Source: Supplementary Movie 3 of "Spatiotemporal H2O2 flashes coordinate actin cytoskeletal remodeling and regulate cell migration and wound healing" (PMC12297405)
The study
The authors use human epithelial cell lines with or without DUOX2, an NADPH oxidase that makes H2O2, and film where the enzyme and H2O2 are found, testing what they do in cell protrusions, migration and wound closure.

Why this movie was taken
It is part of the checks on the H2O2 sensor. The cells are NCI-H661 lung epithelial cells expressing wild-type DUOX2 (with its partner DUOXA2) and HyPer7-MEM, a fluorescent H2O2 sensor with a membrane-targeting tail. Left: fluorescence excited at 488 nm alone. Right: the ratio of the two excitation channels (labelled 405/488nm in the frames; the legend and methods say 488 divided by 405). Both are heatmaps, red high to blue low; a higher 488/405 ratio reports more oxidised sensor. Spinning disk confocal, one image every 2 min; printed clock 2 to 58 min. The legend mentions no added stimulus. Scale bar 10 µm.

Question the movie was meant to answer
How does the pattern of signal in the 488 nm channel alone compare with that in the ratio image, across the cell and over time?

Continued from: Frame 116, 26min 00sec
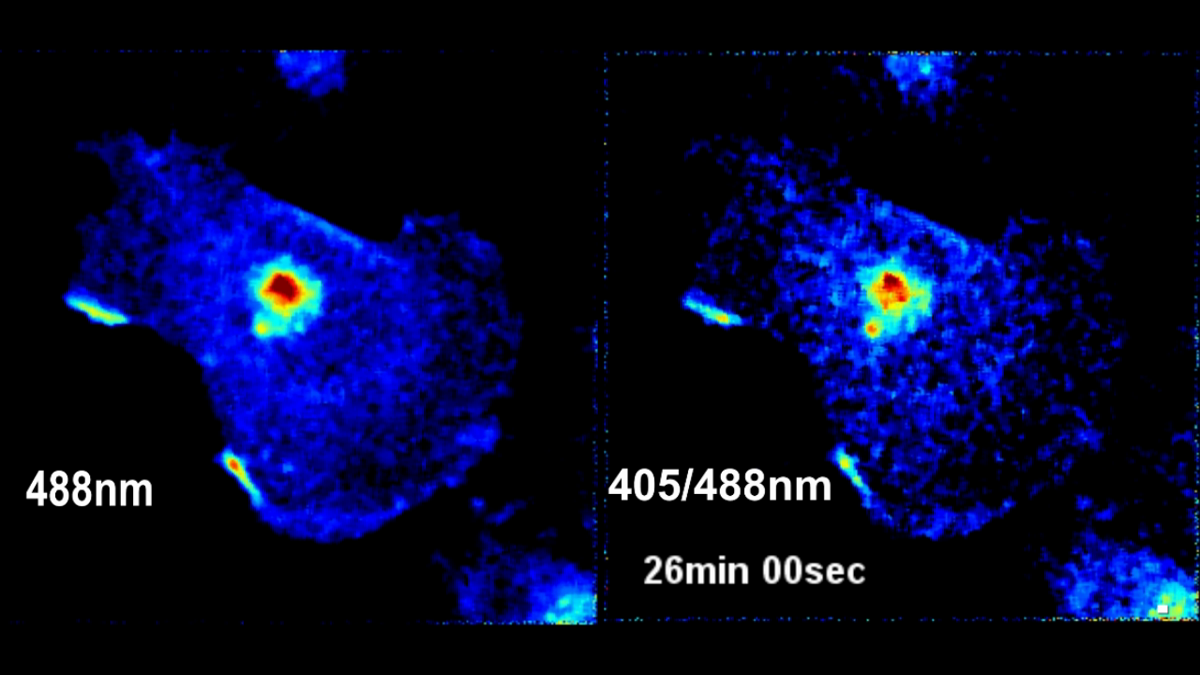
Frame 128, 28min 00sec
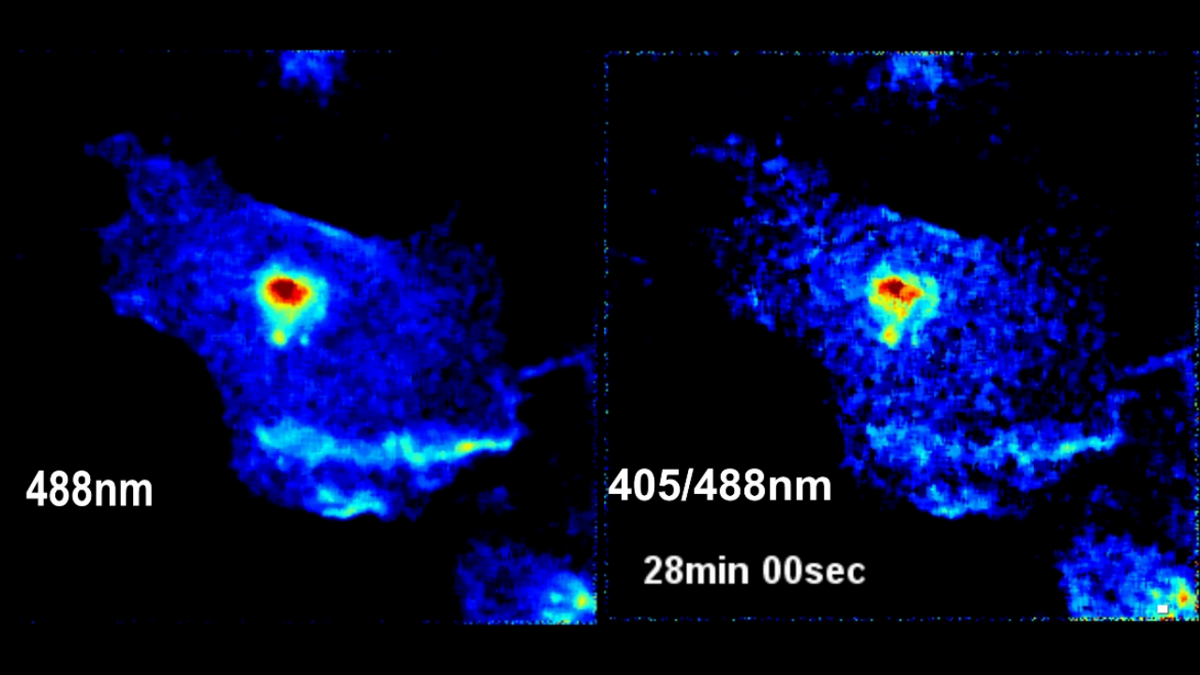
The cell swaps its two margin bars for a long ridge running across the broad end, set back from the front. Both bars have gone within two minutes, and the arm corner that carried the bar best matched in the ratio has withdrawn, so that advance and its probable oxidation were short-lived.

The broad end's front and outer side have also drawn in, with a separate patch left at the leading edge. The ridge is therefore probably a membrane fold or dorsal ruffle raised as the sheet retracts, although its starting point was not captured. It recurs in the ratio but is patchier and lower, and its 488 peak near the outer corner falls most. Extra membrane probably supplies much of that peak, with a smaller rise in oxidation.

A thin strand now extends from the outer side to beyond the field, perhaps a retraction fibre or a neighbour's process. The central pool persists, with its satellite joined by a broader trail.

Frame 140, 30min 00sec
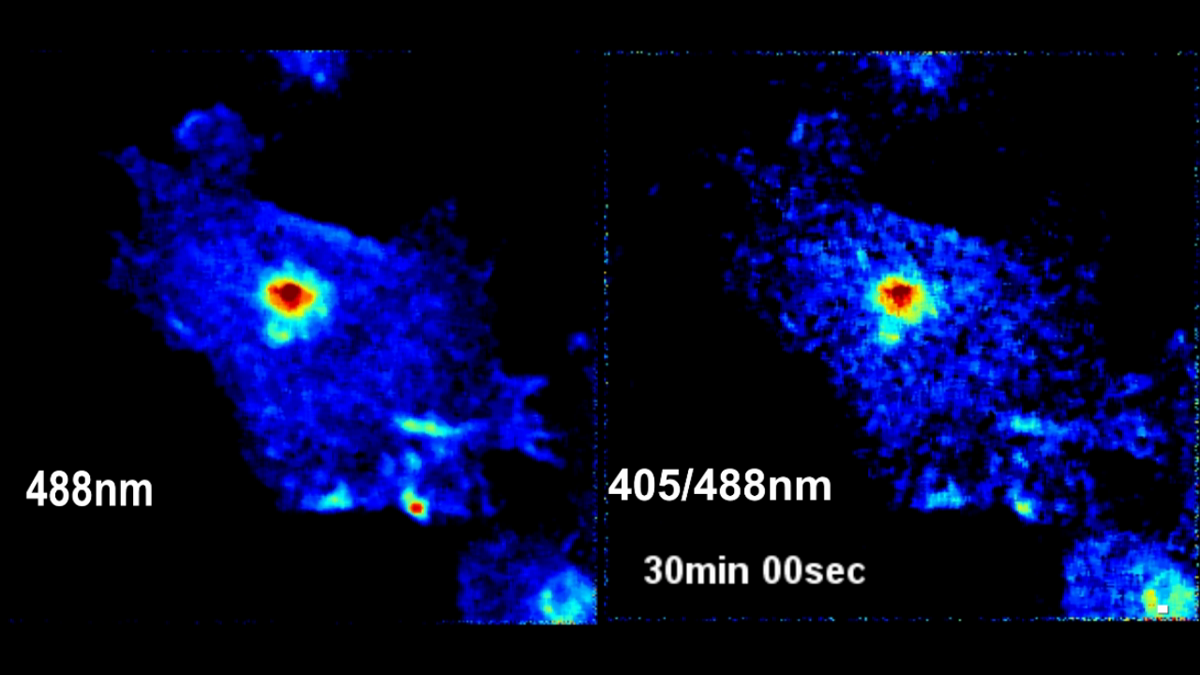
The cell collapses its long ridge within two minutes and gathers signal into small sites at the broad end. Only a short bar remains, near the outer half of the old ridge and slightly farther inward, consistent with a fold flattening or breaking up. The front's patch persists smaller, while a compact new spot appears beside it.

That spot rivals the central pool at 488 but reaches only an intermediate level in the ratio. Oxidation probably rises there, perhaps from DUOX2, but bunched membrane likely inflates the 488 peak; movement between exposures could also contribute.

The broad end's inner corner draws in, straightening the concave margin, as its outer side pushes out a ragged, dim lamella near the former strand. At the opposite end, a rounded bulge with a faint rim appears, also low in both views. Spreading again occurs without strong oxidation. The central pool persists while its satellite weakens.

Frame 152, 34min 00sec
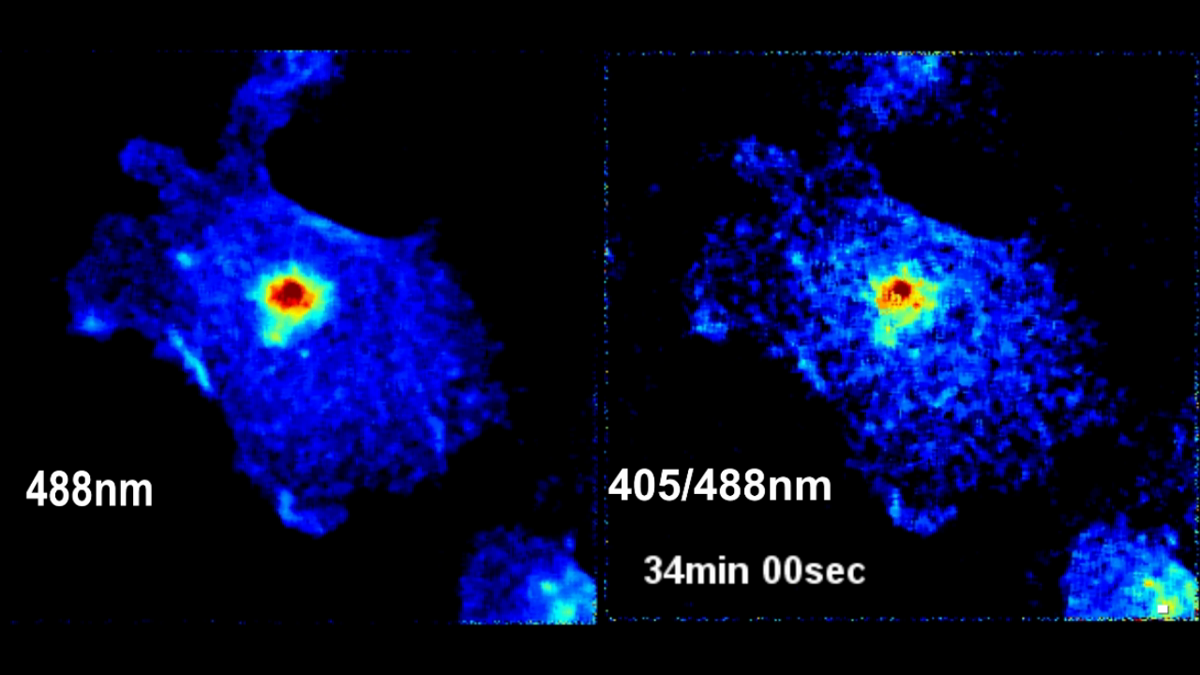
The cell clears the signal from its broad end and shifts its edge activity back toward the arm. The inner bar and both front spots, including the one that rivalled the central pool at 488, are gone after four minutes; a weak short bar marks a small tongue at the front. The ragged outer lamella has drawn in, leaving a smoother contour.

At the arm, a wide, thin lamella has spread and carries a small spot at its outer corner. A narrow bar lies on the concave margin just beside it, along a strip that has also pushed outward, so here signal accompanies an advance. The spot keeps nearly its full level in the ratio, whereas the bar loses about a fifth and ends at a similar level. Oxidation is therefore modest at both, and folded membrane probably adds to the bar's 488 signal.

At the far end, a dim bridge now reaches the neighbour, near where the rounded bulge was, as a separate finger extends beside it. Which cell built the bridge is unclear, and contact cannot be told from overlap. The bridge and finger again lack strong oxidation, while the central pool and satellite persist within a slightly broader halo.

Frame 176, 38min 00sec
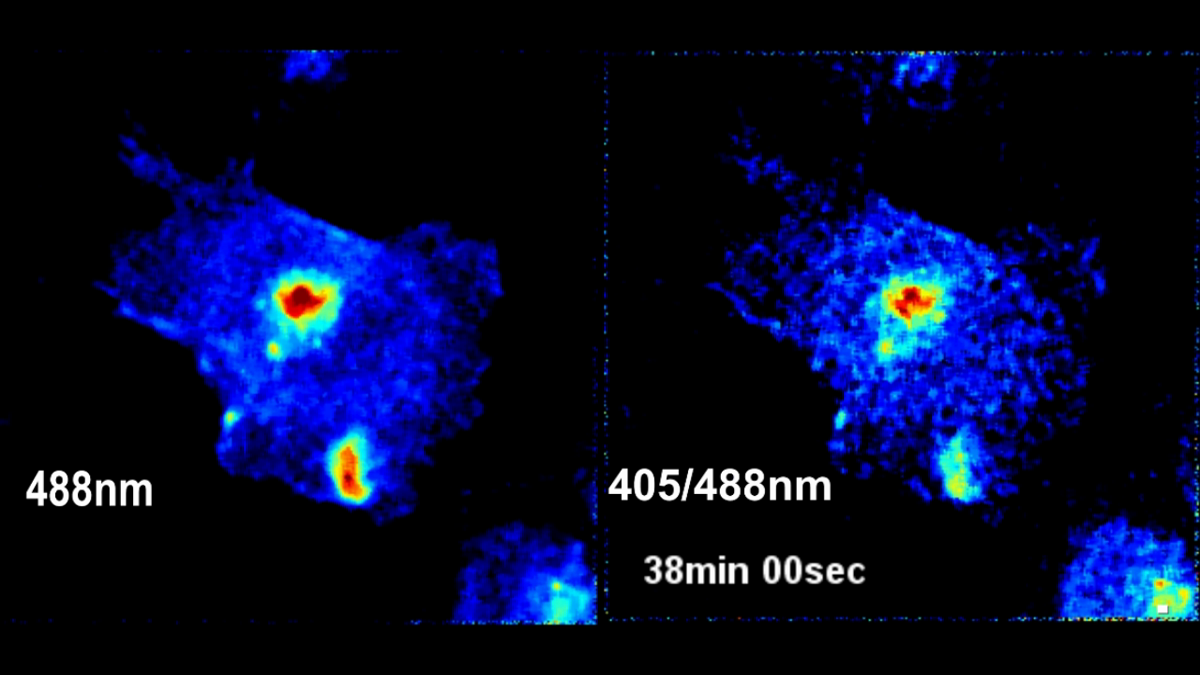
The cell raises a strong signal at the broad end's front, then carries or rebuilds it farther inward as that front draws back. By 36 min an intense band lined the front, mostly on newly extended membrane; two minutes later that strip has withdrawn, and a compact patch lies just behind the retracted edge, turned roughly across the old band. A ruffle folding back and collapsing would fit, as would a separate new site.

Band and patch both approach the central pool at 488 but reach only intermediate ratio levels. Local oxidation probably rises, perhaps from DUOX2, while folded membrane inflates the 488 signal. Signal here lasts across two samples, though not in one fixed place.

The arm briefly carried two edge spots at 36 min; its tip has since drawn in, leaving a faint rim. The bridge to the neighbour thinned and broke, and the adjacent finger shrank to a strand, so that connection was short-lived. A new lamella on the opposite side stays dim. The central pool persists, with its satellite more distinct.

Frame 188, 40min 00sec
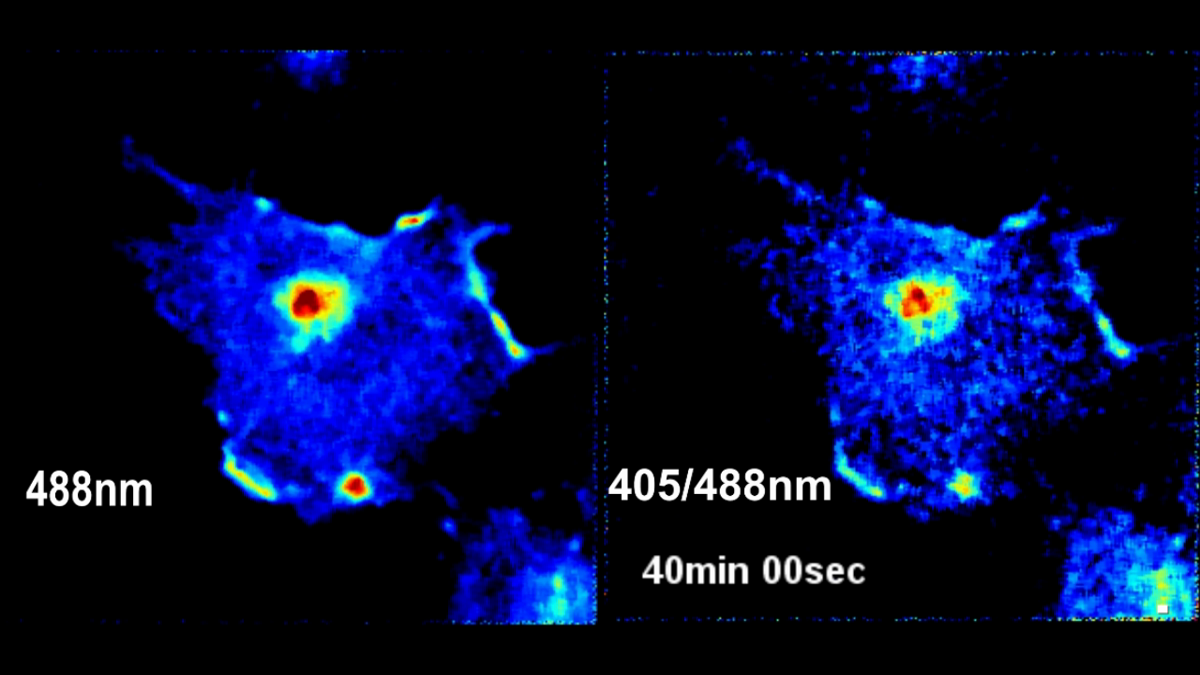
The cell spreads its edge activity to several sites at once, including the lamella on the side opposite the arm, which was dim at 38 min. That lamella's edge has pivoted, its upper corner drawing in while its lower corner advances and trails a thin fibre, and a narrow, beaded sensor band now lines it. Here signal follows spreading, so a new lamella's dimness can be temporary. The band's lower part holds up fairly well in the ratio, supporting local oxidation, perhaps from DUOX2. A short bar beside the adjacent notch drops much further, so folded membrane probably supplies more of its 488 peak.

At the broad end, the elongated patch condenses into a round spot as the outer side retracts, fitting a collapsing ruffle. It matches the central pool at 488 but stays intermediate in the ratio. A new band lines the inner corner, also weaker in the ratio. The arm withdraws further, losing its rim. The central pool persists while its satellite blurs into a diffuse extension.

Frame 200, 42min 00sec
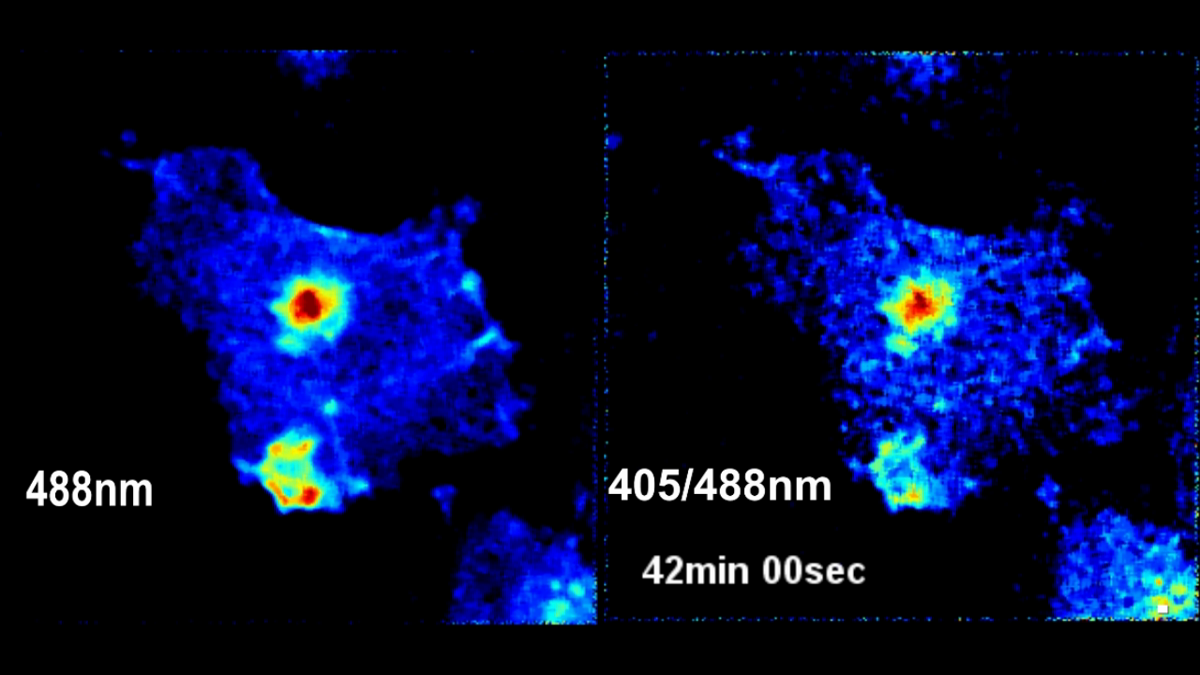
The cell gathers its edge signal into one broad, folded-looking patch at the broad end and spreads dim membrane elsewhere. The inner corner's band and the nearby round spot are gone. An uneven patch now extends inward from the front between their former sites, as this end narrows. A ruffle folding back over the sheet, or the two sites merging, would fit, but two-minute sampling cannot separate them. At 488 the patch's front nears the central pool, yet it is only intermediate in the ratio. Folded membrane therefore probably adds brightness to a real, smaller rise in oxidation, perhaps from DUOX2.

The lamella opposite the arm draws back along the edge its beaded band had lined, leaving faint remnants, while dim membrane spreads beyond it toward the broad end. The band thus fades as its edge turns from advance to retraction. The adjacent notch partly fills and its bar disappears as nearby tips withdraw, while a thin sheet expands around the strand at the far end. These advances again lack strong oxidation. The central pool persists, with its satellite distinct again in both views.

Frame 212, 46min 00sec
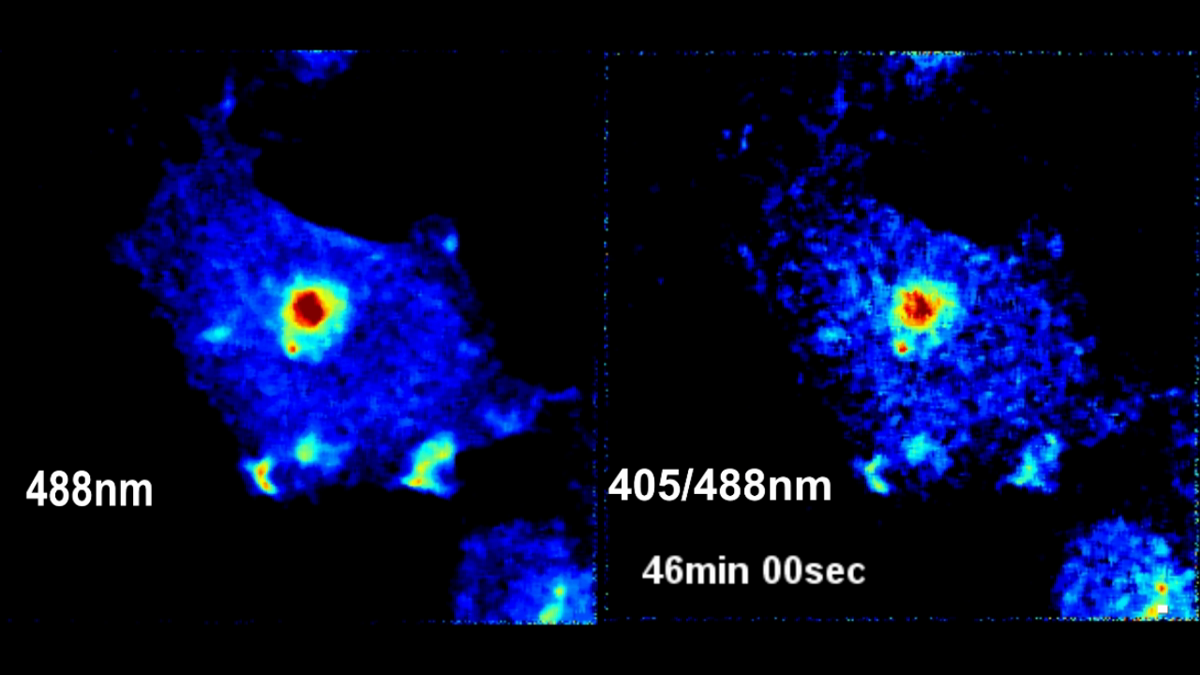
The cell dissolves the single folded patch at its broad end and widens that end into a front with a signal site at each corner. Dim membrane now spans the space between a narrow bar at the inner corner, close to the old patch, and a new, larger patch at the outer corner, where little sensor showed before. A weak inward remnant suggests that the ruffle flattened as the sheet spread, while the outer patch is probably a separate ruffle on newly extended membrane. Both corner sites fall further below the central pool in the ratio than at 488, so modest oxidation, perhaps from DUOX2, is probably exaggerated by folded membrane.

The lamella opposite the arm loses its remaining edge band and draws in to a tapering process. At the far end, a thin process now reaches toward the neighbour, again dim.

The satellite tightens into a sharp point that is strong in both views, making real oxidation more likely there than at the corners. The central pool's core broadens by about a fifth in both views, perhaps reflecting more oxidised sensor gathering there or a change in focus.

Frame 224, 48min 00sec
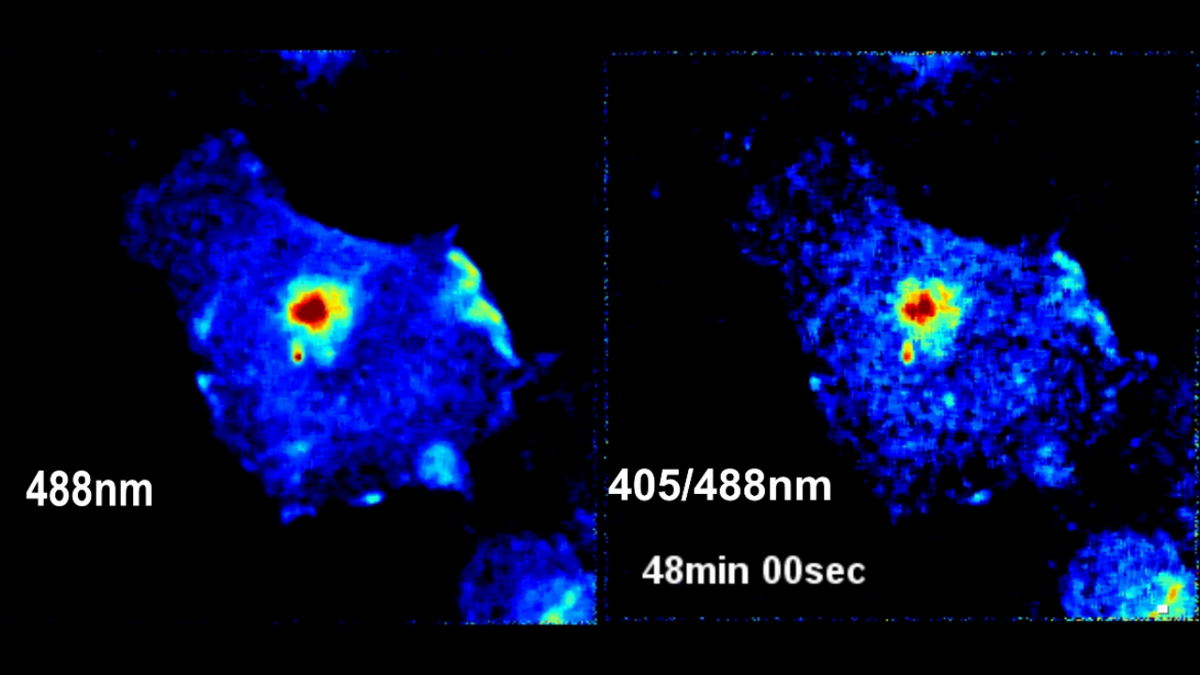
The cell moves its main edge activity from the broad end to the side opposite the arm within two minutes. A long, segmented band now lines an edge there that has bulged outward, where only a small spot was present, while the tapering process just below has thinned and drawn in. Its length and kinks suggest a ruffling front. The band drops clearly below the central pool in the ratio, so modest oxidation, perhaps from DUOX2, probably combines with folded membrane at 488.

At the broad end, the inner bar vanishes as a dim corner extends, and the outer patch shrinks to a soft, rounded remnant, low in the ratio and fitting a flattening ruffle. A small new spot marks the front between them. The far end withdraws its thin process into a broad, dim lobe, again spreading without strong oxidation.

The satellite elongates but stays strong in both views. The central core becomes less round, with a wider halo, so this compartment persists while changing shape or focus.

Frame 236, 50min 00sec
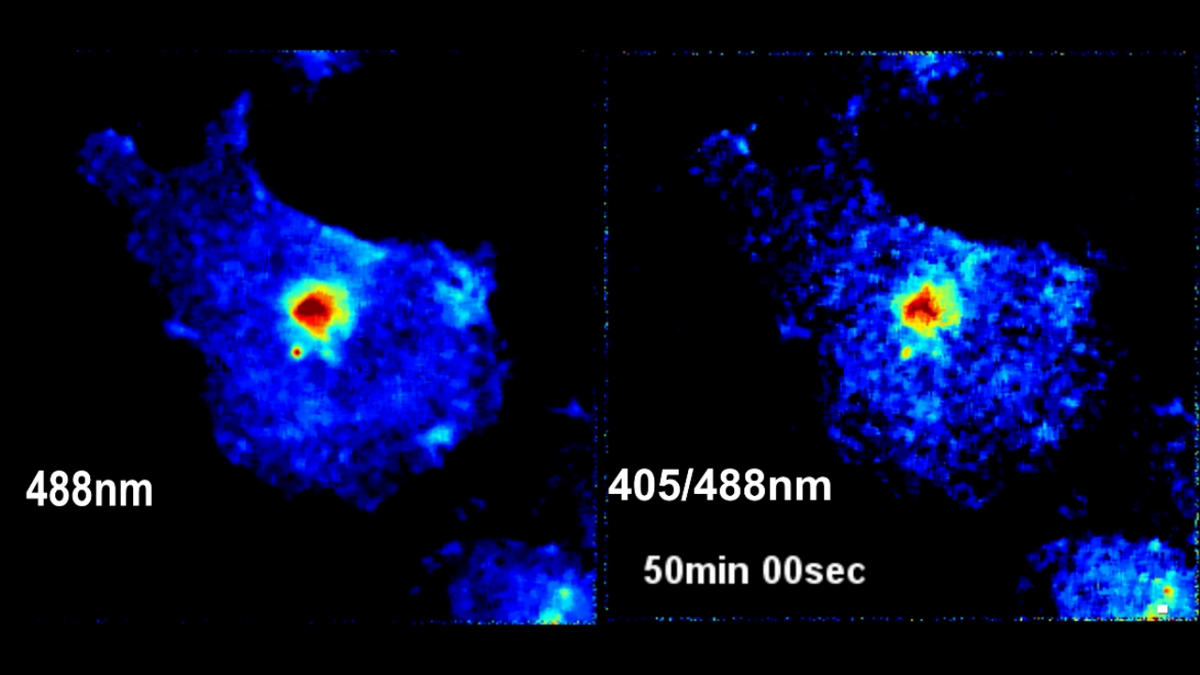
The cell takes down its long edge band within two minutes and divides its far end into two processes. On the side opposite the arm, the segmented band has become a diffuse, mottled patch behind a dim margin, while the edge below it fills out. A ruffle flattening or folding back would fit. The patch is low in the ratio, so any oxidation linked to the band was brief.

The broad end loses its front spot and draws in both corners, leaving a more rounded contour; the outer patch shrinks to a weak spot. At the far end, the lobe's middle retracts between a spike and a knob-tipped process. Both are dim, so this remodelling again proceeds without strong oxidation.

A faint wedge appears along the smooth arc nearest the central pool, in both views. The satellite rounds up and stays sharp at 488 but weakens in the ratio, perhaps through partial sensor reduction or slight movement between exposures. The central pool persists, its core changing shape.

